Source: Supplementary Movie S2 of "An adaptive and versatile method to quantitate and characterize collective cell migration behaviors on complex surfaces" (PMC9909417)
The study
The authors place spheroids of the human breast cancer line MDA-MB-231 on flat surfaces (glass, or mats of random or aligned synthetic electrospun fibres), film them live, and measure cell movement by tracking nuclei.

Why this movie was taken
It is the aligned-fibre example. The fibres are dextran vinyl sulfone, 1–2 µm in diameter and coated with type I collagen. Spheroids were started from 1,000 cells, grown for 6 days, stained with Hoechst (a nuclear dye) and left to settle for 2 h before imaging. The file has two panels, not labelled: left, phase contrast, with the fibres visible as fine lines; right, white on black, apparently the Hoechst channel of the same field. Epifluorescence microscope, one frame every 30 min for 24 h; the printed clock runs from 02:00 to 26:00 (h:min). Scale bar 200 µm. No drug or genetic change is mentioned.

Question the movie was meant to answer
How do a spheroid and its cells behave over a day on a mat of aligned fibres, and does the fibre direction matter?

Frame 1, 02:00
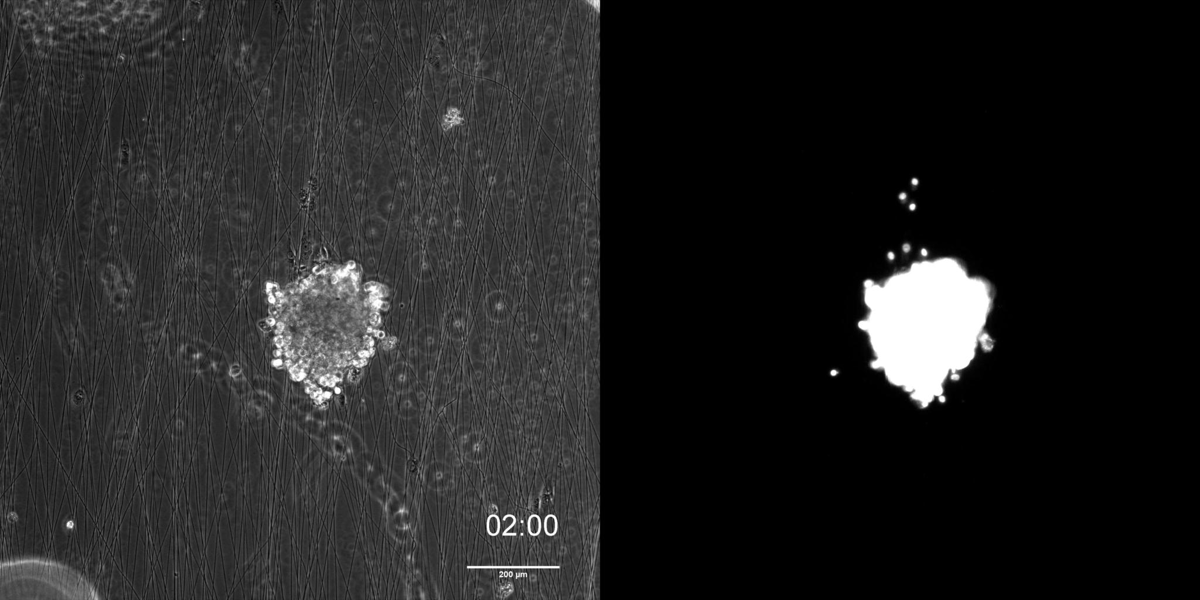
The system is a ball of MDA-MB-231 cells, a mesenchymal-like human breast cancer line, resting on parallel collagen-coated fibres. These cells are known to make little E-cadherin, so they hold together weakly and can leave as individuals. On collagen I they typically grip through integrins such as α2β1, then pull with actomyosin. A fibre only 1–2 µm wide restricts where adhesions can form, so protrusions and traction should line up along it, which is contact guidance. The experiment asks whether that cue turns spreading in all directions into dispersal along one axis.

At 2 h the spheroid is still compact, about 250 µm across, and its Hoechst-stained nuclei overlap too densely to separate. Many rim cells are round and phase-bright, so they have probably attached little and not yet spread. Adhesion has begun at one pole facing along the fibres: darker, flatter cells lie against the mat there, and a small group of nuclei sits about 100–170 µm beyond the edge on the same axis. These may be early leavers, but one frame cannot exclude cells shed during placement, and a lone nucleus also lies off to the side. The spheroid is slightly longer along the fibres, though it may have landed with that shape.

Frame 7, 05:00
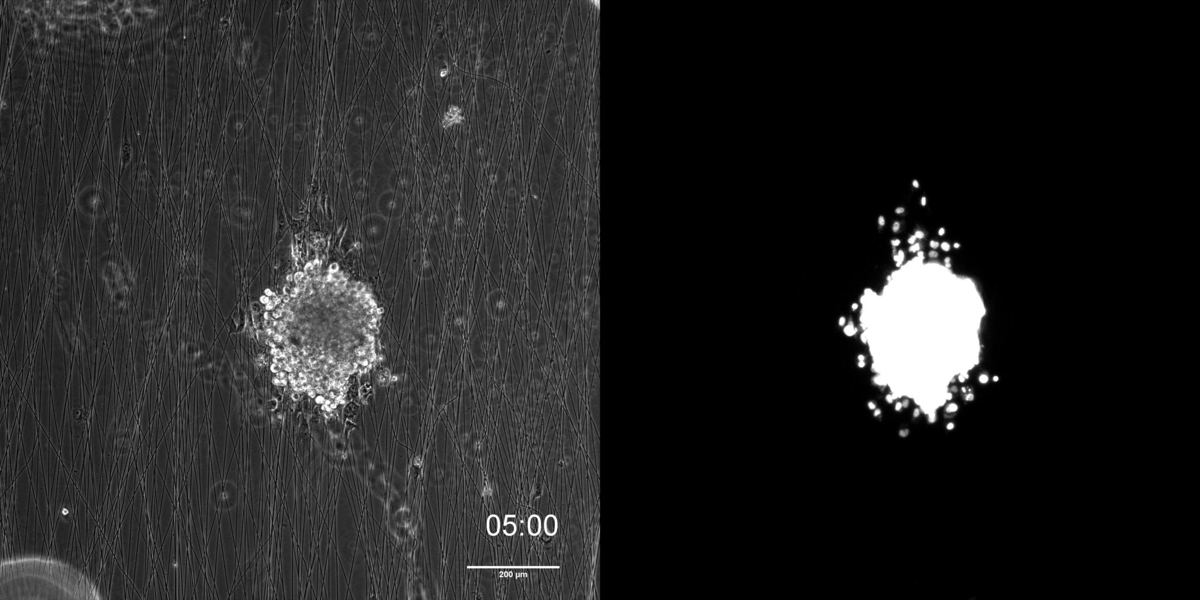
The spheroid has begun shedding cells onto the mat: rim cells are attaching, flattening and crawling out, most strongly at the pole where adhesion started. There, nuclei that had hugged the edge move outward along the fibres at roughly 15–25 µm/h if I have followed the same ones, while more emerge behind them. In phase, these cells are dark and elongated parallel to the fibres, as expected if collagen-bound adhesions direct their traction. They separate as individual nuclei, consistent with weak cohesion.

Nuclei also appear at the opposite pole and, in smaller numbers, along the flanks, so exit is not strictly confined to one axis; the fibres so far bias how far cells get. Emergence is gradual, probably paced by integrin engagement and spreading; three hours is too short for division to explain much of it. The core remains dense and barely smaller.

The small outer group is attached, with dark bodies lying along the fibres, but it gains no net ground: the outermost nucleus stays put, and one neighbour slips about 40 µm back toward the spheroid by 04:30. These cells may have been shed during placement or left early; either way, they are not simply marching outward.

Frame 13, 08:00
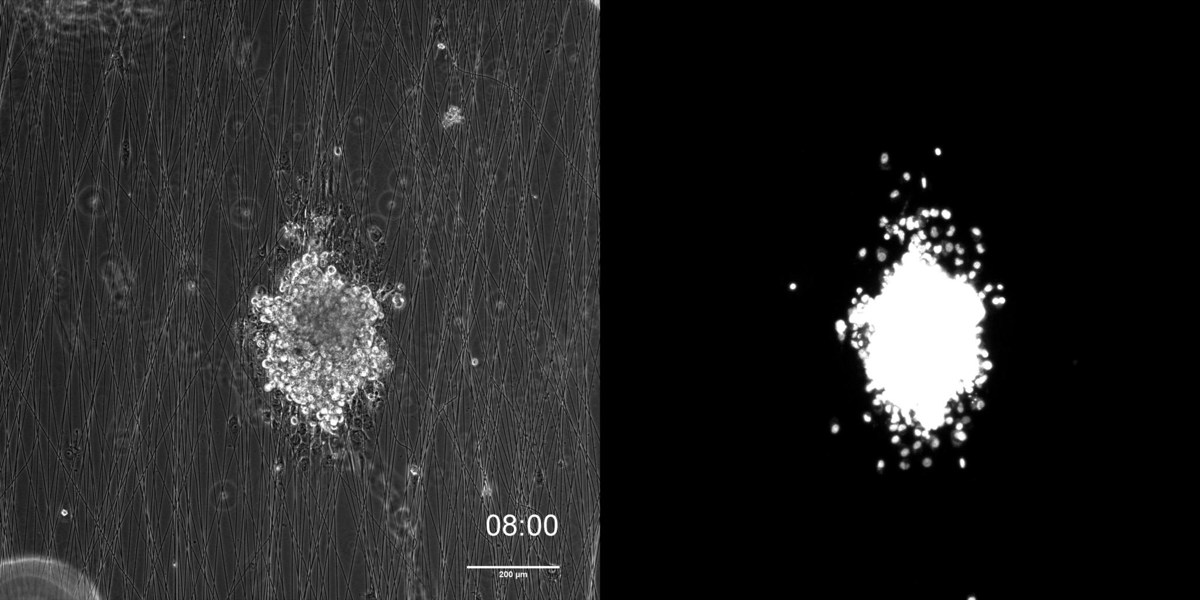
The spheroid now disperses from both poles, and its flanks loosen: the side that was nearly smooth is studded with nuclei. Flank cells mostly stay near the rim, while the fronts extend along the fibres, by roughly 65 µm at the later-starting pole. One cell shows the guidance clearly: after leaving a flank, it travels parallel to the fibres at about 125 µm/h with a dark, stretched body, so it is crawling rather than drifting. That is fast but plausible; in other work, breast carcinoma cells on single fibres averaged about 70 µm/h, twice their speed on flat matrix (PMC8234170).

At the first pole, speeds and even directions differ. Two nuclei overtake the former leader at roughly 50–60 µm/h, while a neighbour makes about 14 µm/h. The former leader itself advances about 40 µm by 07:00, then backs up about 25 µm along the same line, so it is motile and a cell on these fibres can reverse. Each cell is probably cycling its own adhesions and contractions, rather than following a cohesive front. The new front-runner is round and phase-bright, so it may be weakly attached or entering mitosis.

The isolated nucleus beside the flank appears abruptly, more like a drifting cell than a migrant. The core remains a large reservoir.

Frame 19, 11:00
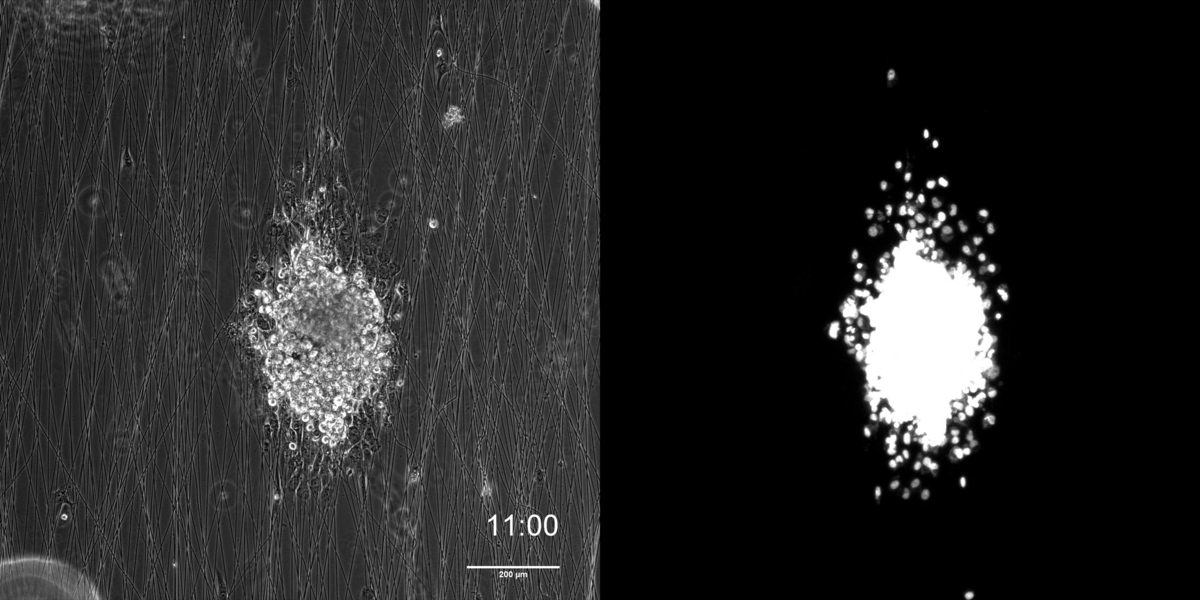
Dispersal is becoming more axial. The nuclear cloud lengthens along the fibres from roughly 680 to 900 µm, about 780 µm without its single leader, while its width gains only about 30 µm. More flank cells loosen but stay near the rim, so the fibres probably limit crosswise travel more than exit.

At the first pole, one nucleus takes the lead, advancing about 180 µm: it sprints at roughly 120 µm/h around 09:00–09:30, then slows to about 30 µm/h. Such bursts fit individual cycles of adhesion, contraction and release. The earlier round front-runner barely advances and is now dark and spread. Its close partner came from behind, so the pair is not evidence of mitosis. The opposite front advances more evenly, at about 20 µm/h, with spindle-shaped cells aligned to the fibres.

The fast flank cell keeps crawling parallel to the fibres as a dark, spread body, covering about 350 µm between 08:00 and 10:30 (near 140 µm/h) and reaching the field edge by 11:00. Its nuclear signal blanks out around 09:30–10:00 while the body stays visible, so a missing nucleus here does not mean a lost cell. The isolated nucleus beside the flank, by contrast, vanishes with its phase-bright body within 30 minutes, as a drifting cell would. The core remains dense.

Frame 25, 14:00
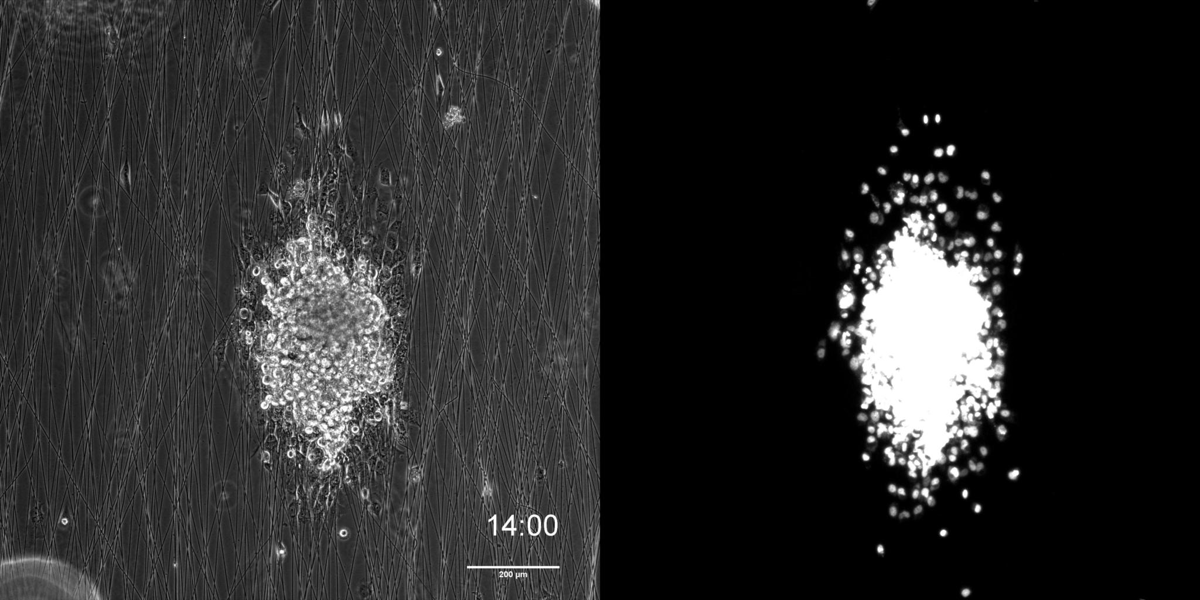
The spheroid keeps feeding cells onto the mat, and the fibres still set the direction for the bulk as well as for the fastest individuals: the span holding most of the nuclear signal grows by about 100 µm along the fibres and only about 25 µm across, though a few outlying flank nuclei reach farther sideways.

At the first pole, the leader accelerates to roughly 80–95 µm/h after 13:00 and reaches the field edge. Its dark, spread body stretches along the fibres in phase, so it is crawling rather than drifting. Behind it, two spindle cells lie parallel along the fibres yet average only about 10 and 18 µm/h: alignment does not guarantee speed. At the opposite pole, one cell breaks from the front at about 40 µm/h; its round neighbour appears abruptly and stays put, probably having settled there.

On one flank, two close nuclei press together around 12:00, then separate along the fibre direction. They were already a pair at 11:00, so this is two cells overlapping and parting, not a division. The core's later-starting side resolves into separate nuclei, suggesting it is loosening and flattening.

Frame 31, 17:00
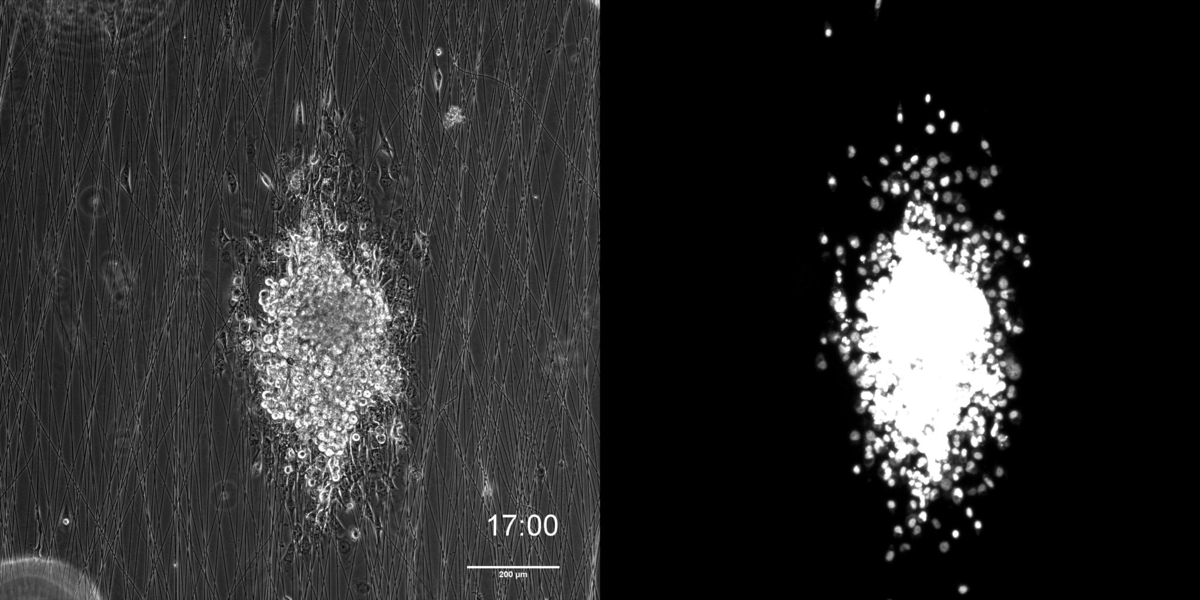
The spheroid continues to disperse mainly along the fibres: the bulk of the nuclear cloud lengthens by about 70 µm and widens by about 30 µm. The later-starting pole leads: its front row gains perhaps 75–95 µm, against about 45 µm at the first pole. The cell that had broken from its front sprints to the field edge by about 15:30, so cells are already leaving view there. Behind the row the core opens into separate nuclei with dark gaps, probably because weakly cohesive cells are leaving or settling onto the mat, while the other half stays dense.

If I follow the same nucleus, one flank cell waits until about 15:30, then runs parallel to the fibres at roughly 75 µm/h with a dark, spread body, so it is crawling. The far leader beyond the first pole does the opposite: it halts at the field edge, stretched and forked over the fibres.

A different cell enters the field beyond the first pole around 15:30 and moves along the fibres toward the spheroid at about 35–40 µm/h. Its dark, elongated body shows that it is attached and crawling, though its origin is unknown. The fibres thus probably set an axis rather than an outward direction.

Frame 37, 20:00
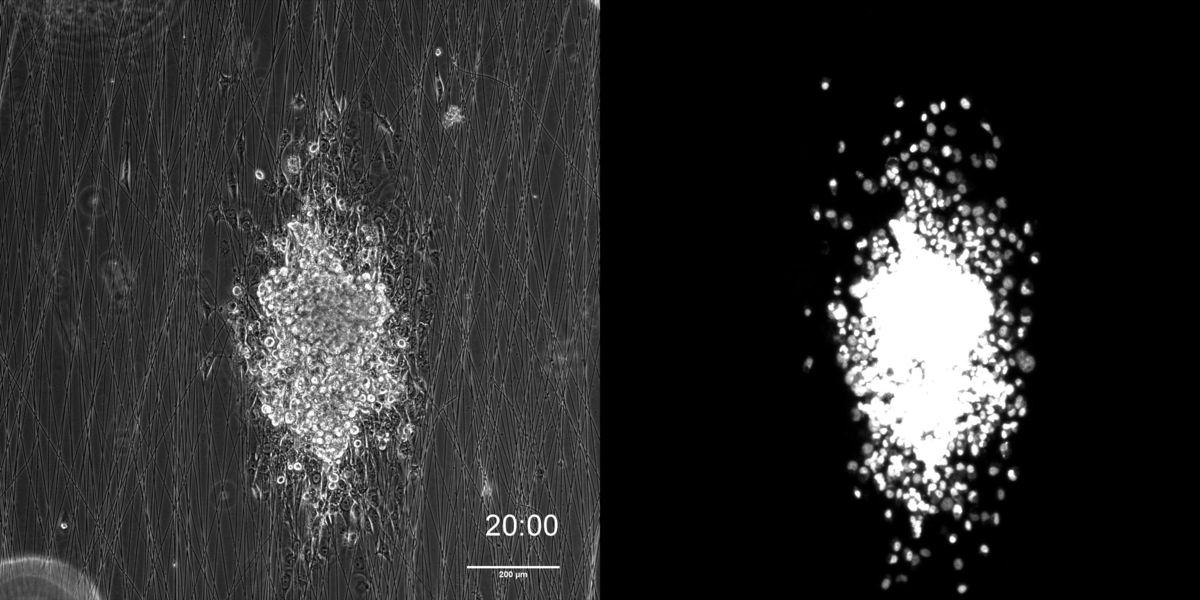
The spheroid keeps loosening, and its axial bias holds: the bulk of the cloud gains about 65 µm along the fibres against 20 µm across, although the outermost flank nuclei move out by nearly 50 µm. The later-starting pole still advances about 60 µm, roughly 20 µm/h. At the first pole the front stands still because its cells disagree: the front-runner backs up about 55 µm between 18:00 and 20:00 while neighbours gain 30–35 µm. Behind them, more separate nuclei fill the space and the dense core's shoulder thins, so cells are probably still being supplied.

The fast flank cell also turns round: after 17:30 it briefly rounds up, returns about 60 µm along its line by 19:00, then heads out again. Other flank cells sit farther out as dark, branched bodies rather than spindles. They may be gripping several fibres at once, including the occasional crossing strand, which would allow slow sideways travel.

The incoming cell continues toward the spheroid at a steady 35–40 µm/h. Together these cells show that fibres set an axis, not an outward direction. Behind the first-pole front, a former spindle has become round and phase-bright, perhaps losing its grip or entering mitosis. At the other end, a nucleus near the field edge stays put throughout.

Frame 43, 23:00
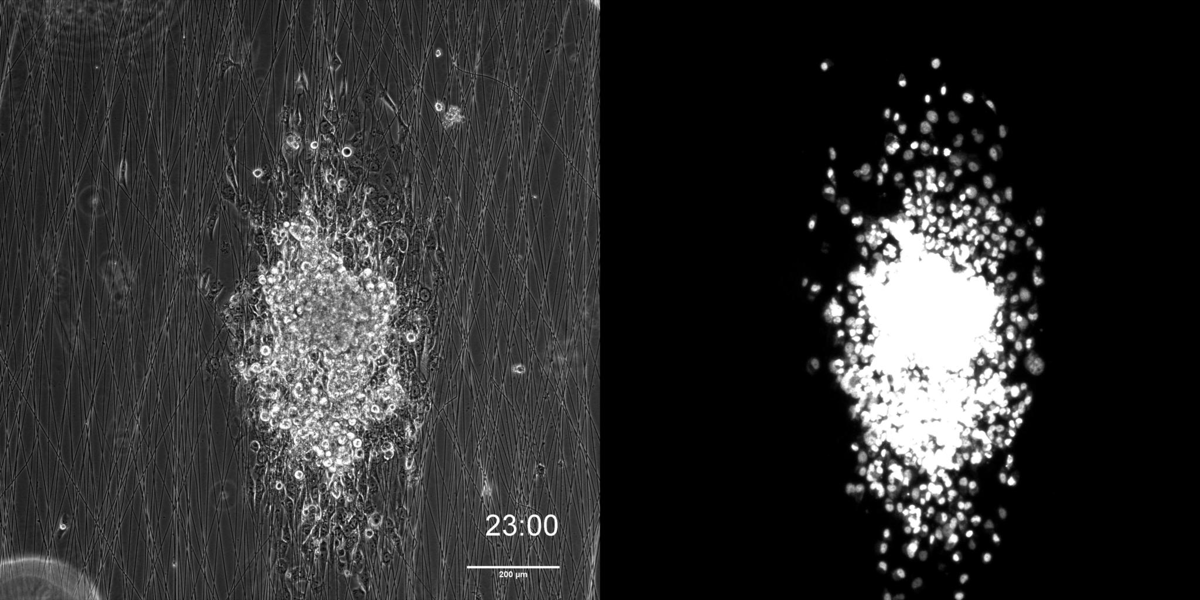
The spheroid still disperses along the fibres: the bulk of the cloud gains about 50 µm lengthwise and under 20 µm across. The first pole advances again because a new leader comes through: a cell with a larger, dimmer nucleus emerges from behind, passes the former front-runners and gains about 95 µm (roughly 30 µm/h). Another gains about 50 µm, yet some neighbours in the same row hardly move. The stall was therefore not a barrier, and cells probably set their own pace. The later-starting front row now reaches the field edge, so its advance can no longer be measured fully.

The core's later-starting half opens further into separate nuclei, leaving a smaller dense remnant. Fading Hoechst could also shrink that saturated area, but isolated nuclei do not look clearly dimmer.

The incoming cell pauses around 20:30–21:00, then backs away about 55 µm along the same line; its front and rear probably swapped. If I follow the same nucleus, one flank cell that was branched over crossing fibres becomes a spindle and travels about 65 µm parallel to them, so a branched cell can return to guided movement. Several cells near the first pole are round and phase-bright, one of them since about 20:00; that is long for mitosis, so poor attachment or damage is also possible.

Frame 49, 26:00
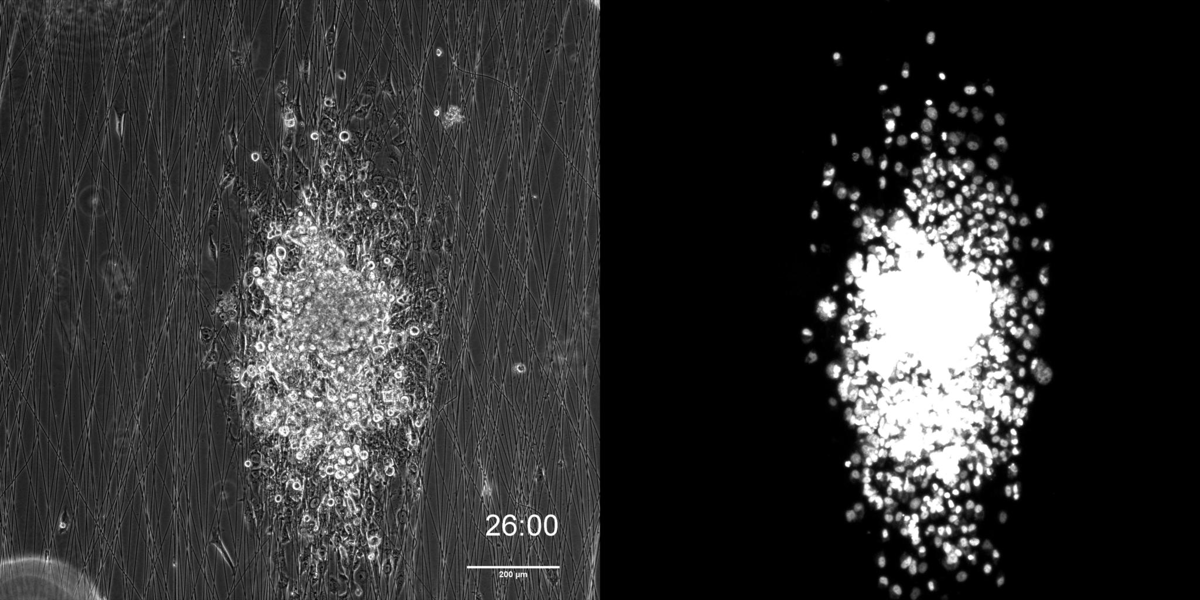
The spheroid is still shedding cells along the fibres: the first-pole leader advances about 55 µm (near 20 µm/h) and several followers about 20–45 µm, while the cloud widens by only about 20 µm. The core's shoulder thins further, yet a dense remnant persists, so a day has not emptied it.

Two neighbouring flank cells separate in opposite directions along the fibres: one, after pausing around 23:30, runs about 100 µm toward the later-starting pole, the other about 70 µm toward the first. The incoming cell retreats another 35 µm by 24:30, then turns back slightly and shifts about 25 µm sideways, perhaps after switching fibres. Direction along the axis is evidently each cell's own choice.

Near the first pole, both former front-runners round up by 26:00 and several other cells remain round and phase-bright, some for hours. This may be weakening adhesion, stalled division or damage.

A spindle cell far to one side also moves along the fibres, at roughly 35 µm/h, without visible Hoechst. The nuclear panel appears blanked that far out, so this need not mean poor staining, but nuclear counts miss such migrants.

By 26 h the cloud spans at least 1,200 µm along the fibres, reaching the field edge, against about 540 µm across. This supports contact guidance, though this movie alone has no random-fibre or flat comparison.

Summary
The MDA-MB-231 spheroid acts as a reservoir of weakly cohesive cells that attach to collagen-coated fibres and crawl away mostly as individuals. Integrin grip and actomyosin traction probably drive this, though neither is labelled. At 02:00 the spheroid is compact, with round rim cells and a few nuclei beyond one pole. By 05:00 cells flatten and leave, mainly at that pole, and by 08:00 both poles are shedding while the flanks loosen. Individual speeds range from near zero to about 140 µm/h; the fastest cells have dark, spread bodies, so they crawl rather than drift. By 17:00 the later-starting pole leads and its half of the core resolves into separate nuclei. The first pole stands still around 20:00, as its front-runner backs up, and advances by 23:00 behind a new leader. By 26:00 the nuclear cloud spans at least 1,200 µm along the fibres and about 540 µm across, around a dense remnant. Division may contribute, but this movie cannot measure how much.

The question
Over a day, the spheroid loosens into an elongated cloud while its cells disperse along the fibres, so fibre direction appears to matter. The length-to-width ratio of the bulk of the nuclear signal rises steadily, from about 1.2 at 02:00 to 1.7 at 08:00, 2.1 at 14:00 and 2.2 at 26:00, and nuclear steps are about 1.5–1.9 times larger along the fibres than across them in every three-hour interval. In the paper's companion movie of a spheroid on a surface without a shared fibre direction, the same ratio stays near 1 and steps show almost no bias. Contact guidance is therefore the likeliest explanation. The bias is incomplete, since flank cells also exit, and it is underestimated late on, because cells leave the field from about 14:00–15:30. Limits remain: one spheroid per condition, this one slightly elongated at the start, and a nuclear panel that appears blanked far from the spheroid.

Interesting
The fibres set an axis without setting a direction. At least four cells reversed along their line: an early leader after 07:00, a flank cell after 17:30, the first-pole front-runner between 18:00 and 20:00, and a cell that crawled toward the spheroid, paused near 20:30–21:00, then backed away. I am fairly confident of these. Imaging every few minutes with labelled actin, on fibres with and without a nearby spheroid, would test repolarisation and any attraction.

The core opens unevenly. By 20:00 the later-starting half has gaps between nuclei while the other half stays dense, perhaps reflecting local differences in cohesion, contact or thickness. The asymmetry is clear, its cause is not. Confocal stacks with collagen and adhesion labels, across many spheroids, could separate these.

One flank nucleus is dim, granular and about 40 µm across, roughly twice its neighbours. It keeps that form from 17:00 to 26:00 while moving about 65 µm outward across the fibres, so a passing overlap or poor focus is unlikely. It may belong to a polyploid giant cell, a type described in this line after drug or chemical stress (PMC9960874, PMC7212590); my confidence is moderate. A membrane marker and DNA-content measurement would tell.

Late in the movie some cells near the first pole become round and phase-bright and stay so for hours. Poor attachment, mitotic arrest or light damage are all possible; a death dye and a mitosis marker would separate them.

